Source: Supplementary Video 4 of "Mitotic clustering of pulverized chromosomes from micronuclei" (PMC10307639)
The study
The authors induce missegregated chromosomes to form micronuclei in human cells, then follow the damaged chromosomes through cell division and test which DNA-damage-response proteins, including CIP2A and TOPBP1, affect their behaviour.

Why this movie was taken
To follow CIP2A in living cells that carry micronuclei. The cells are human DLD-1 colorectal cancer cells with CIP2A knocked out and replaced by CIP2A fused to a HaloTag, labelled with the far-red dye JF646 and shown in false colour. Single panel with no labels. The colours are not stated: red is probably chromatin (H2B-mCherry) and green probably CIP2A-HaloTag. The related figure also uses sfGFP-NLS to judge whether the micronuclear envelope is intact, but that channel does not seem to be shown here. Micronuclei were probably induced with doxycycline and auxin (Y chromosome). Frames are probably maximum projections of 11 planes 0.5 µm apart (60x objective), probably every 5 min; no clock or scale bar is visible in the frames supplied.

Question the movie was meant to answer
Where is the CIP2A signal in a micronucleated cell, and what happens to it over time as the cell divides?

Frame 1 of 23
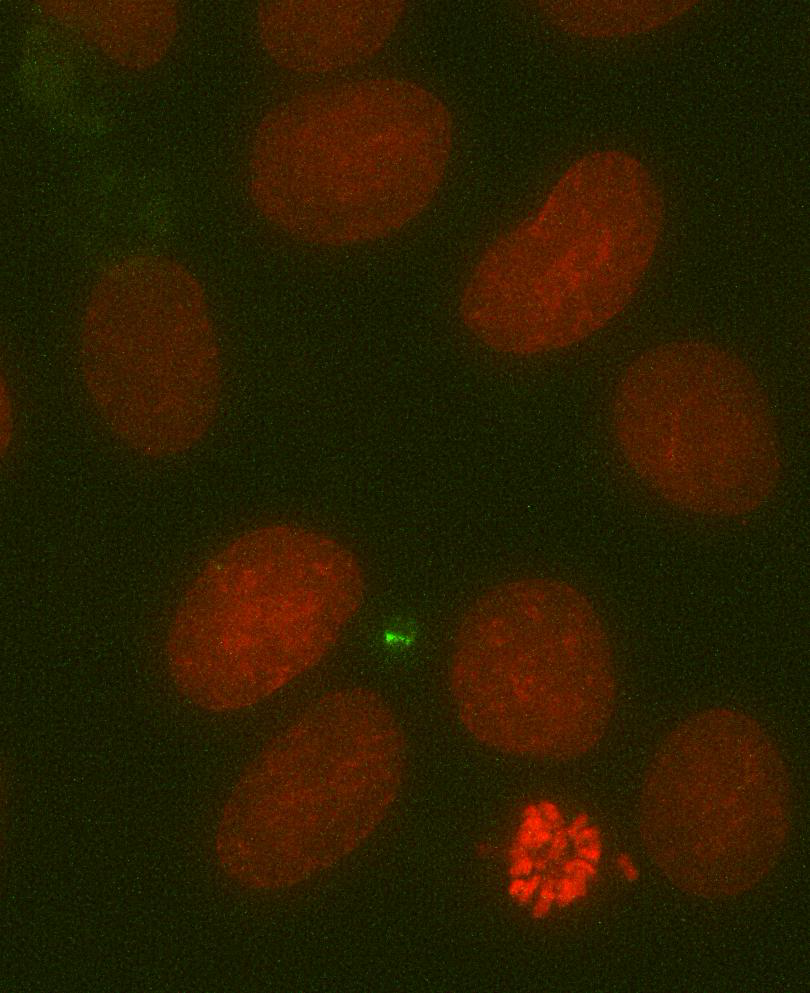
These DLD-1 cells keep most of their genome in one nucleus, but a missegregated chromosome, here probably Y, can be enclosed in a micronucleus with a fragile envelope and faulty replication and repair, where it may shatter. From other work, CIP2A is exported from interphase nuclei and reaches chromatin only at envelope breakdown, where it joins TOPBP1 at breaks (PMC9288427); in ruptured micronuclei it can bind DNA already in interphase, in diffuse and punctate patterns (PMC10937182). The movie asks where CIP2A sits around such DNA and whether it stays there through division.

Most cells are in interphase, with smooth, oval H2B-marked nuclei free of CIP2A; at one edge of the field a weak CIP2A haze lies between nuclei, as cytoplasmic protein would. One cell has entered mitosis: its condensed chromosomes form a prometaphase-like rosette, with a compact chromatin piece on one side and a fainter one opposite. These may be unaligned chromosomes or former micronuclear DNA; neither shows clear CIP2A enrichment.

The strongest CIP2A signal is a small, streaky cluster with a dim rounded halo between interphase nuclei. It could mark a ruptured micronucleus. H2B there is at most a trace, under 1% of a neighbouring nucleus, but one Y chromosome would add only about 1%, so this neither supports nor excludes micronuclear DNA; a midbody remnant or other cytoplasmic assembly remains possible. Which cell owns it is also uncertain.

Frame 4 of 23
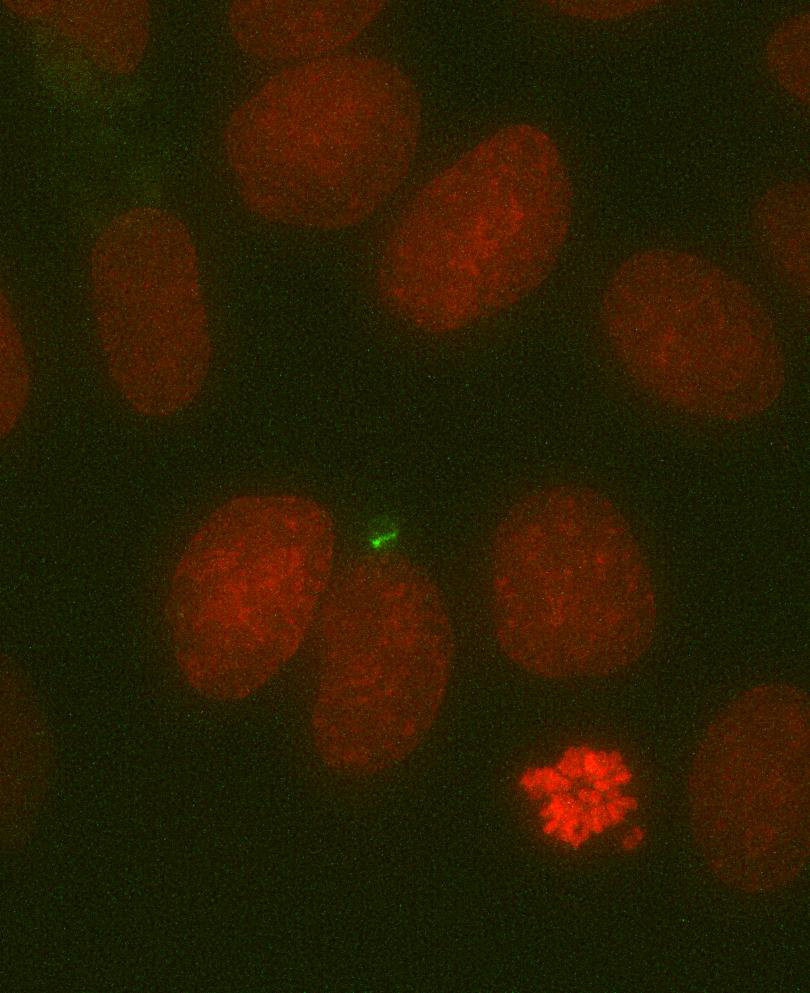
The mitotic cell is still gathering its chromosomes and has not entered anaphase. If frames are 5 min apart, about 15 min have passed. Its chromosomes keep a rosette with a paler centre, as when a prometaphase spindle is viewed end-on. The outlying chromatin piece comes almost to touch the rosette's edge, but its distance from the rosette's centre falls only from about 1.7 to 1.5 rosette radii. Much of the closing gap therefore comes from the rosette's own outline pushing out, and congression of this piece is not shown. The fainter piece opposite is no longer distinct; it may have joined the rosette or left the imaged planes. With the envelope presumably gone, CIP2A could reach this chromatin, yet no enrichment appears, so heavy damage there is unlikely or the signal is below detection.

The interphase CIP2A assembly persists as a compact streak that reorients at the edge of its small, rounded dim halo. The lower neighbouring nucleus has moved up beside it, making that cell a likelier owner. Such stability fits CIP2A held on ruptured micronuclear DNA, but a midbody remnant is not excluded.

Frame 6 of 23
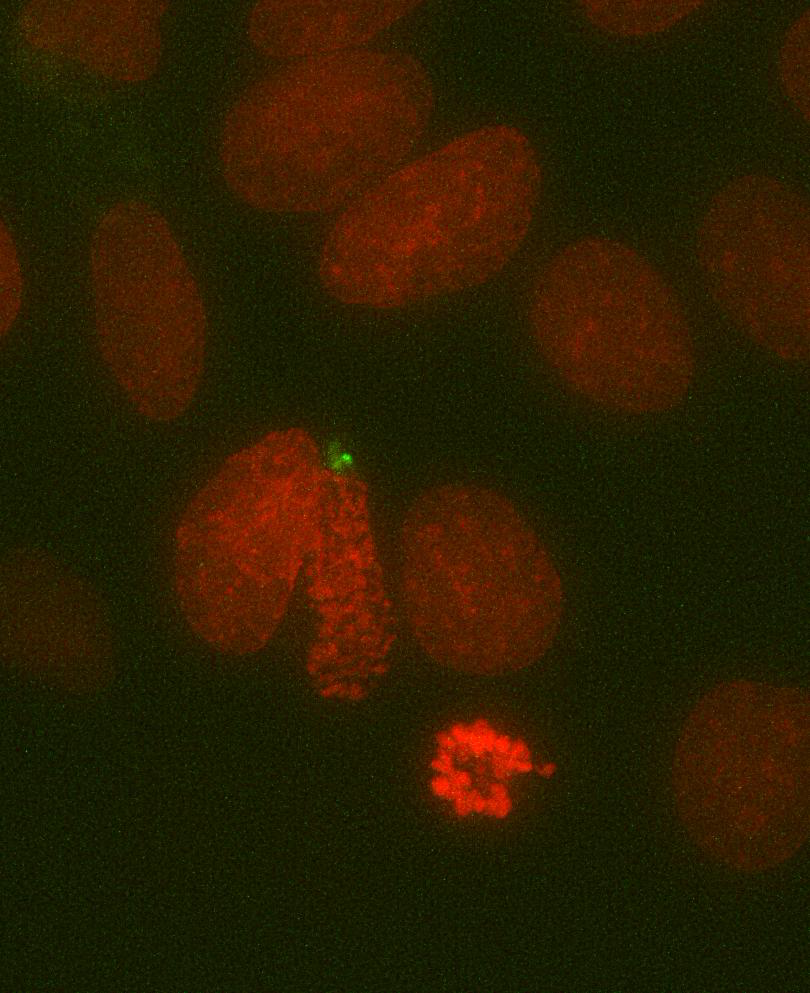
The cell next to the CIP2A assembly is entering mitosis. Its smooth nucleus shows slightly coarser H2B texture one frame earlier, then resolves into short condensed threads inside a narrow, elongated outline. This is prophase, probably driven by CDK1 and condensin II. The threads still keep a nuclear shape, so the main envelope is probably intact or only just failing, and the chromosomes show no CIP2A.

The CIP2A assembly stays at this nucleus's tip as both move, which strengthens this cell's claim to it, although the overlapping left nucleus is also close. Its streak breaks into neighbouring foci and then one bright spot in a dim patch, from rearrangement or tumbling. If this is micronuclear DNA, CIP2A reached it before mitosis, implying early rupture; H2B there is still not clear.

The other mitotic cell has opened into a ring, still before anaphase. Its outlying chromatin remains at the rim without visible CIP2A, so its congression is not complete.

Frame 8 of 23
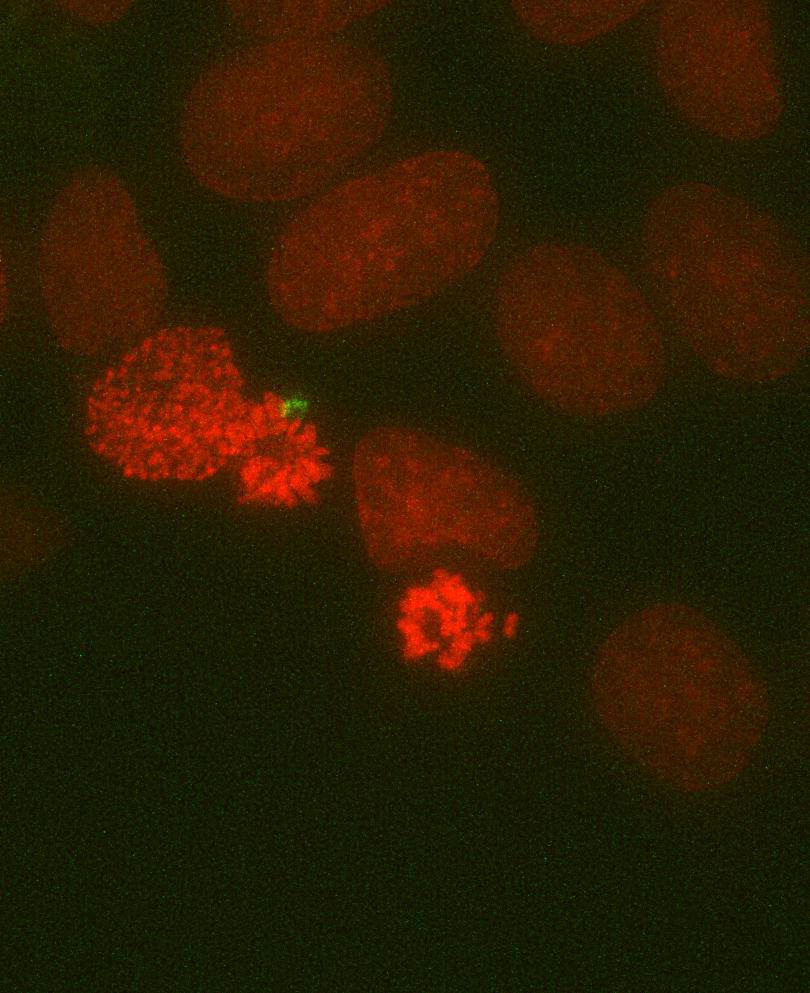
The cell beside the CIP2A assembly has gone from prophase into prometaphase in about 10 min, if frames are 5 min apart. Its nuclear outline gives way first to a bent, two-lobed chromosome mass, then to a compact rosette with arms pointing outward. The envelope has almost certainly broken down, and spindle microtubules are probably gathering the chromosomes.

CIP2A should now have access to all of this cell's chromatin, yet it forms no visible foci on the main chromosomes; the weak haze over them is no more than H2B bleed-through would give. It stays in the one patch, which overlaps the rosette's edge and changes from a bright spot to several weaker foci. This is what damaged micronuclear DNA would do when the main chromosomes are intact, but a midbody remnant or other cytoplasmic assembly would also not spread, so the retention alone does not choose between them.

The left neighbour's chromatin has condensed into a granular prophase pattern, so ownership is not fully settled. In the older mitotic cell, the outlying chromatin is again clear of the rosette's edge, still without visible CIP2A. Its distance from the rosette's centre has not changed, about 1.6 rosette radii, so the piece is holding its position rather than congressing or being expelled.

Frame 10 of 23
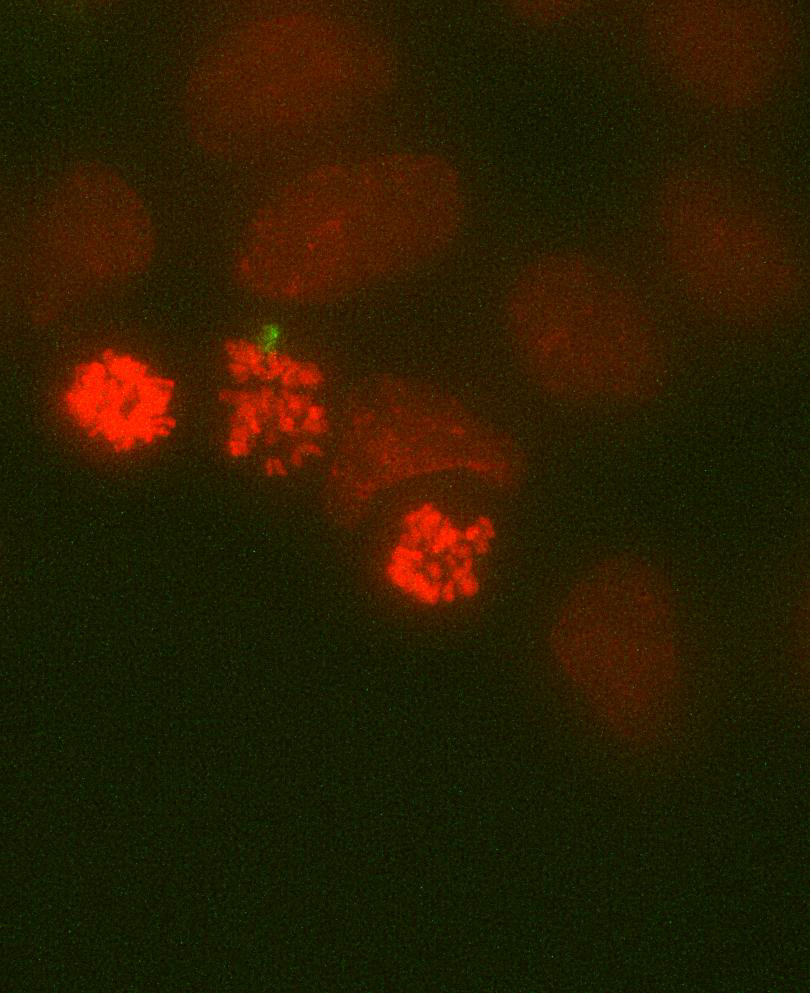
The two cells beside the CIP2A patch are now separate, and the patch has stayed with the right-hand one, which settles ownership. The left neighbour went from granular prophase to a ragged set of condensed arms and then a compact rosette, as its spindle presumably captured the chromosomes. No CIP2A is visible on it.

The CIP2A-bearing cell has loosened rather than tightened: its chromosomes are spread along a longer array with gaps and individually resolved pieces, so it is still in prometaphase with no metaphase plate. CIP2A resolves into a pair of bright foci overlapping the outer chromosomes, then a dimmer, slightly elongated patch projecting beyond them. The dimming may be a focus shift, since the interphase nuclei blur too. CIP2A therefore remains at one peripheral site, as expected if it holds clustered fragments, though distinct H2B there is still unresolved.

In the older mitotic cell, the outlying chromatin moves inward at last and meets the rosette, after holding at much the same distance from its centre. This could be delayed congression, but stable attachment is unproven.

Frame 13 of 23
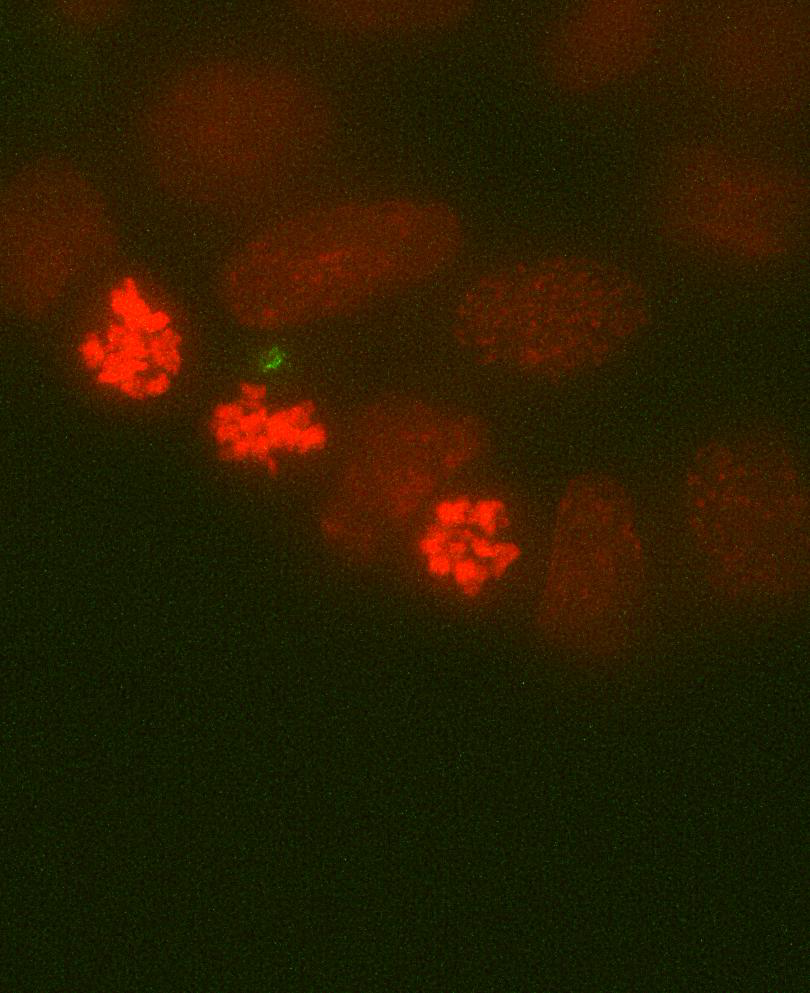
The CIP2A-bearing cell is aligning its chromosomes, but the CIP2A patch is left behind. From the loose array, most chromosomes first gather into a dense plate seen edge-on, with a few stragglers between it and the patch, probably near one spindle pole. Most stragglers then appear to have joined the plate, which now looks ragged with one bump facing the patch, so alignment is incomplete and anaphase has not begun.

CIP2A overlapped a straggler in the first two frames of this interval, then stands alone with a clear gap, although its distance from the plate's centre has not grown. The straggler moved away from it, so that overlap was probably proximity, not tethering. Staying off the plate fits fragments without working kinetochores, as expected if the Y centromere was inactivated. The patch now lies almost exactly on the expected spindle axis, where a pole would be. CIP2A also collects on mitotic centrosomes in other work (PMC9288427), so a pole is an alternative here, though none is marked on the opposite side. H2B in the patch is at most about half that of a single outlying chromosome piece in the older cell, so its DNA is sparse or absent.

The left neighbour has become an irregular mass with a tapered end. The older cell is still in prometaphase after about an hour, if frames are 5 min apart, suggesting checkpoint delay.

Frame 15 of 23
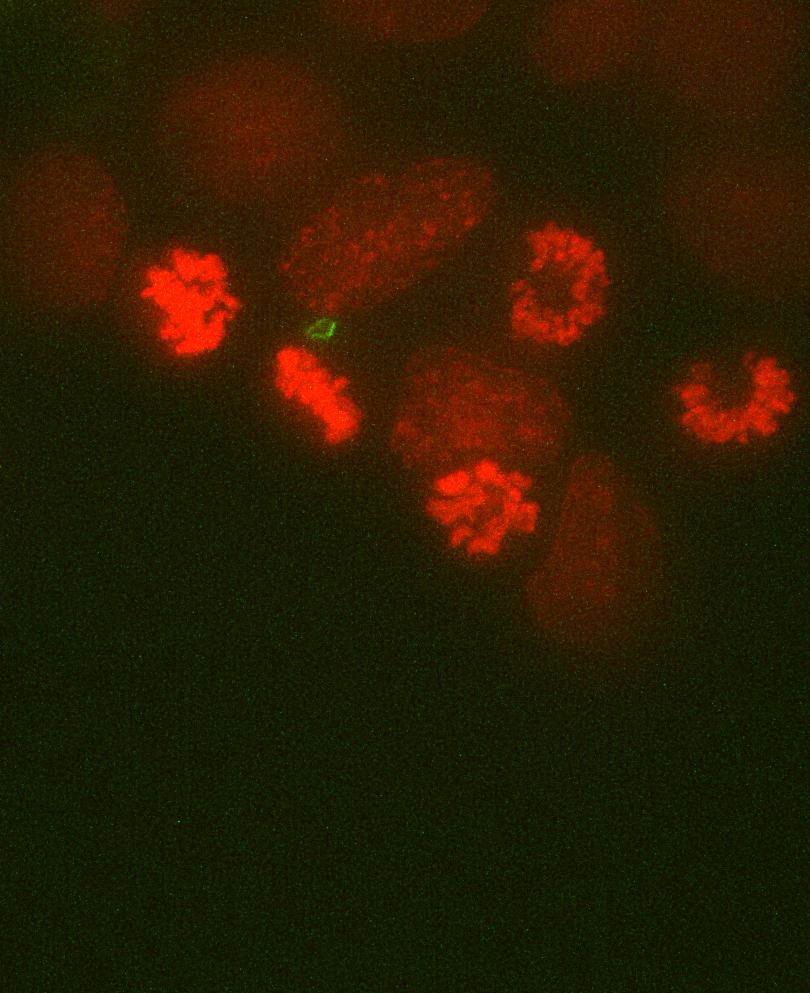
The CIP2A-bearing cell has reached a metaphase-like state without incorporating its CIP2A assembly. Its ragged chromosome mass compacts into a narrow edge-on plate as the bump facing the patch is absorbed, and the plate turns by about 40° in two frames, probably through spindle rotation driven by cortical dynein. CIP2A stays in nearly the same direction from the plate's centre, so the plate's end swings closer to it. It therefore probably lacks a firm spindle attachment, and it is unlikely to be a spindle pole, which would have turned with the plate.

CIP2A goes from a small, irregular outline to diffuse foci, then a sharp, hollow loop. It may coat or bridge clustered fragments; CIP2A–TOPBP1 assemblies can be filamentous in other work (PMC9288427). However, the loop holds no distinct H2B, so its DNA content remains unproven.

Two cells further right progress from granular prophase through separate threads to a ring and a horseshoe of chromosomes, without visible CIP2A. Mitotic entry alone therefore does not produce such an assembly. The older cell remains in prometaphase; no cell has entered anaphase.

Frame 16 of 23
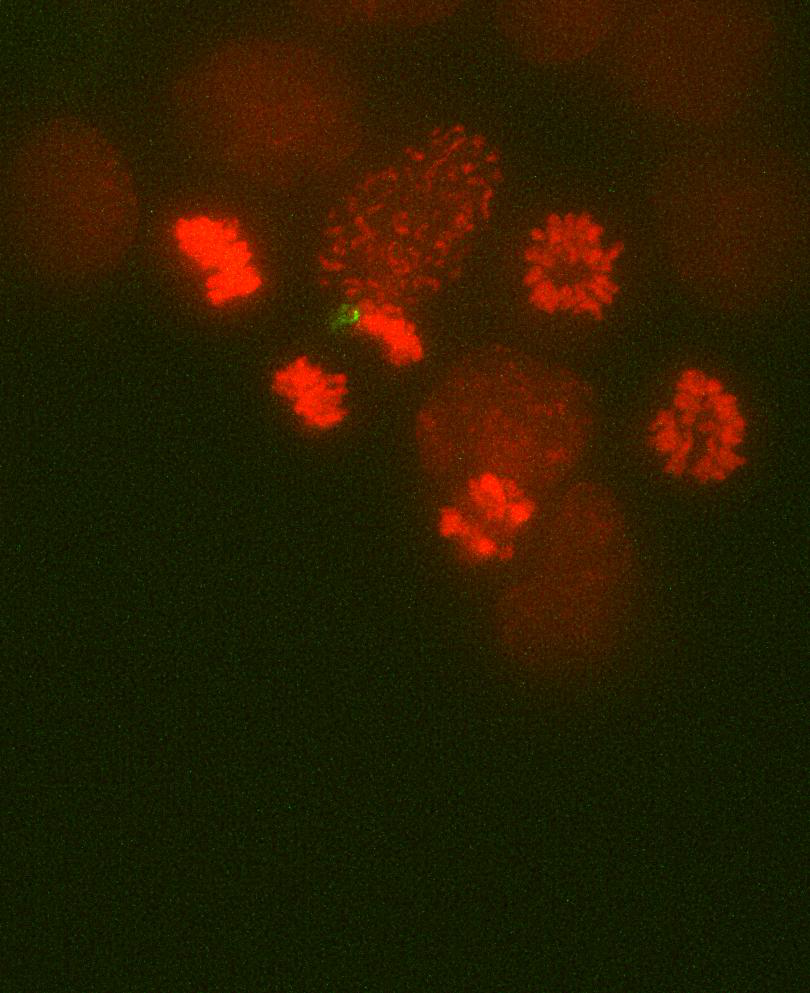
The CIP2A-bearing cell has entered anaphase. Its single plate has become two separate H2B masses lying on either side of the old plate position, so separase has presumably cut cohesin and the spindle has pulled the sister chromatids apart within one frame interval (about 5 min if the assumed rate holds).

CIP2A does not split with them. The whole visible assembly lies off to one side of the spindle axis, at the tip of one chromatid set and slightly toward the midzone; none is on the other set. A spindle pole would lie beyond a set on the axis, so this position argues against a centrosome. The loop is now brightest on the side nearest the chromatids, with a dim tail. This is what clustered acentric fragments biased towards one daughter would look like, and in a companion movie of this study the labelled Y cluster likewise stays off the plate and goes with one set. The set probably moved up to the patch, so contact may be proximity rather than tethering, and H2B within the patch is still not clearly resolved.

The left neighbour now has a metaphase-like plate, and the upper nucleus has reached threaded prophase, neither with visible CIP2A. The older cell's chromosomes form uneven clumps, so I cannot tell continued prometaphase from early anaphase.

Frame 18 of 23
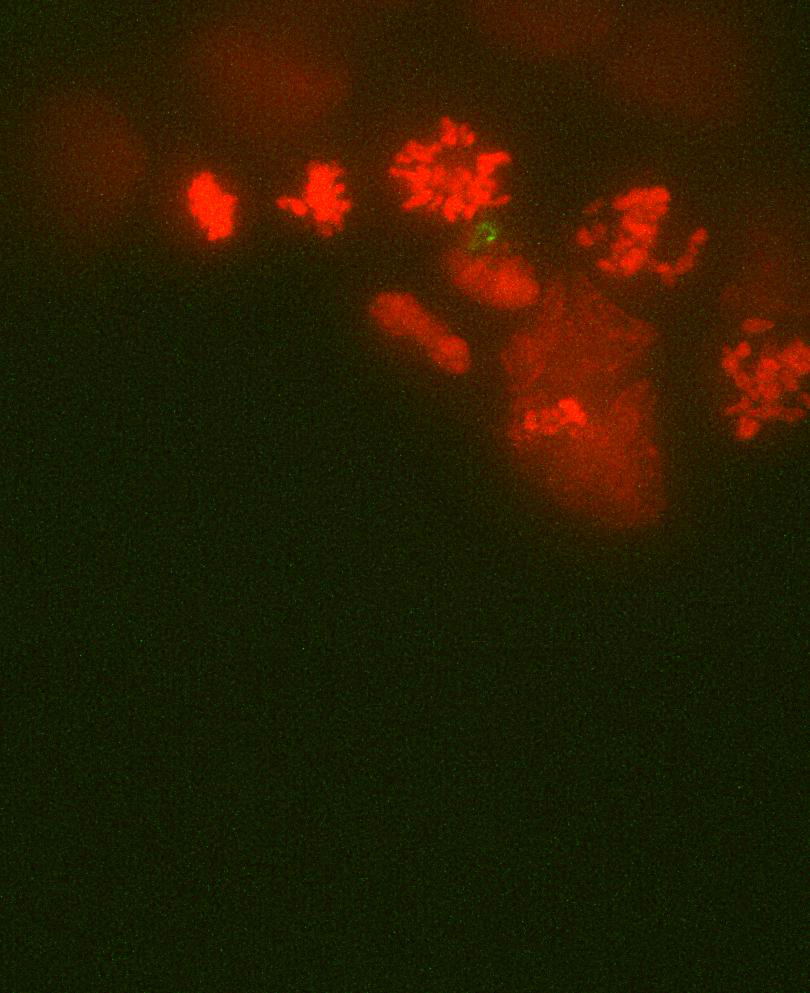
The CIP2A-bearing cell is leaving mitosis, and one daughter has inherited the whole visible CIP2A assembly. Both chromatid sets lose their condensed arms, the CIP2A-associated set first becoming rounder and textured, and both then smooth and dim. This is telophase decondensation, as CDK1 activity presumably falls and envelopes re-form. CIP2A overlaps the upper daughter's rim, then lies just outside its bright chromatin as a hollow loop with a bright spot. Dim H2B extends toward it, but does not clearly fill it. The assembly has therefore persisted through mitosis into one daughter, as clustered fragments would; incorporation into the new nucleus or a new micronucleus remains undecided.

The left neighbour has entered anaphase without visible CIP2A; one set has an arm projecting toward its sister, possibly lagging chromatin. The upper nucleus has gone from prophase threads to a prometaphase ring. The two right-hand mitotic cells have lost their neat rings and are still aligning. The older cell's clumps shrink to a small cluster, probably partly out of focus, so its stage remains unclear.

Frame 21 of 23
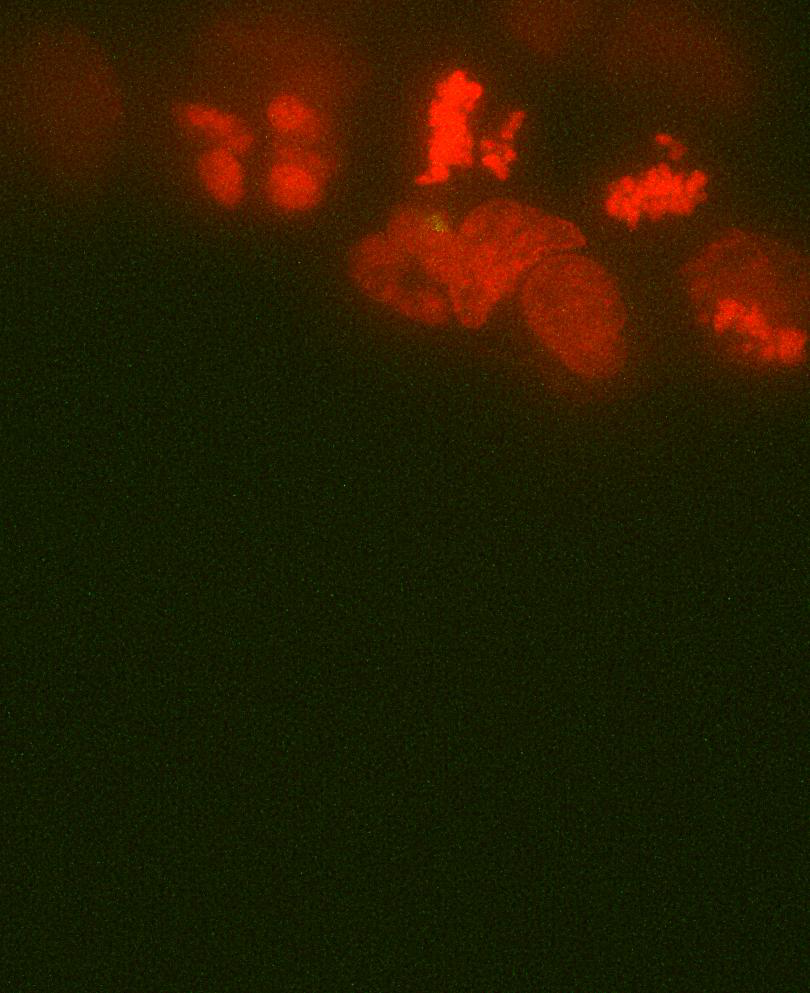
The CIP2A-inheriting daughter is rebuilding an interphase nucleus, and the CIP2A assembly now overlaps its H2B-marked edge. Both daughters swell, dim and become lobed as their chromatin decondenses, the sister curling around a dark centre until the two touch and their outlines partly merge. CIP2A remains a bright focus with a dim tail just outside the main chromatin for two frames, then within one frame loses about half its signal and becomes a faint, granular patch over dim H2B. So abrupt a fall, after a slow decline through mitosis, does not look like steady photobleaching. CIP2A may be dispersing as mitosis ends while the fragments join the nucleus or a micronucleus against it; in other work clustered fragments are often re-enclosed in a nucleus (PMC10937182). The nuclei as a whole keep similar sharpness, but this cell may move in depth, so neither release nor incorporation is proven.

The left neighbour's chromatid sets dim and become paired lobes, probably folded telophase nuclei, without visible CIP2A. The upper and right-hand mitotic cells congress most chromosomes into plates, leaving a few outside; these also lack visible CIP2A, so misalignment alone does not recruit it detectably. The older cell briefly shows an arc of condensed chromosomes, favouring continued prometaphase, before probably leaving the imaged planes.

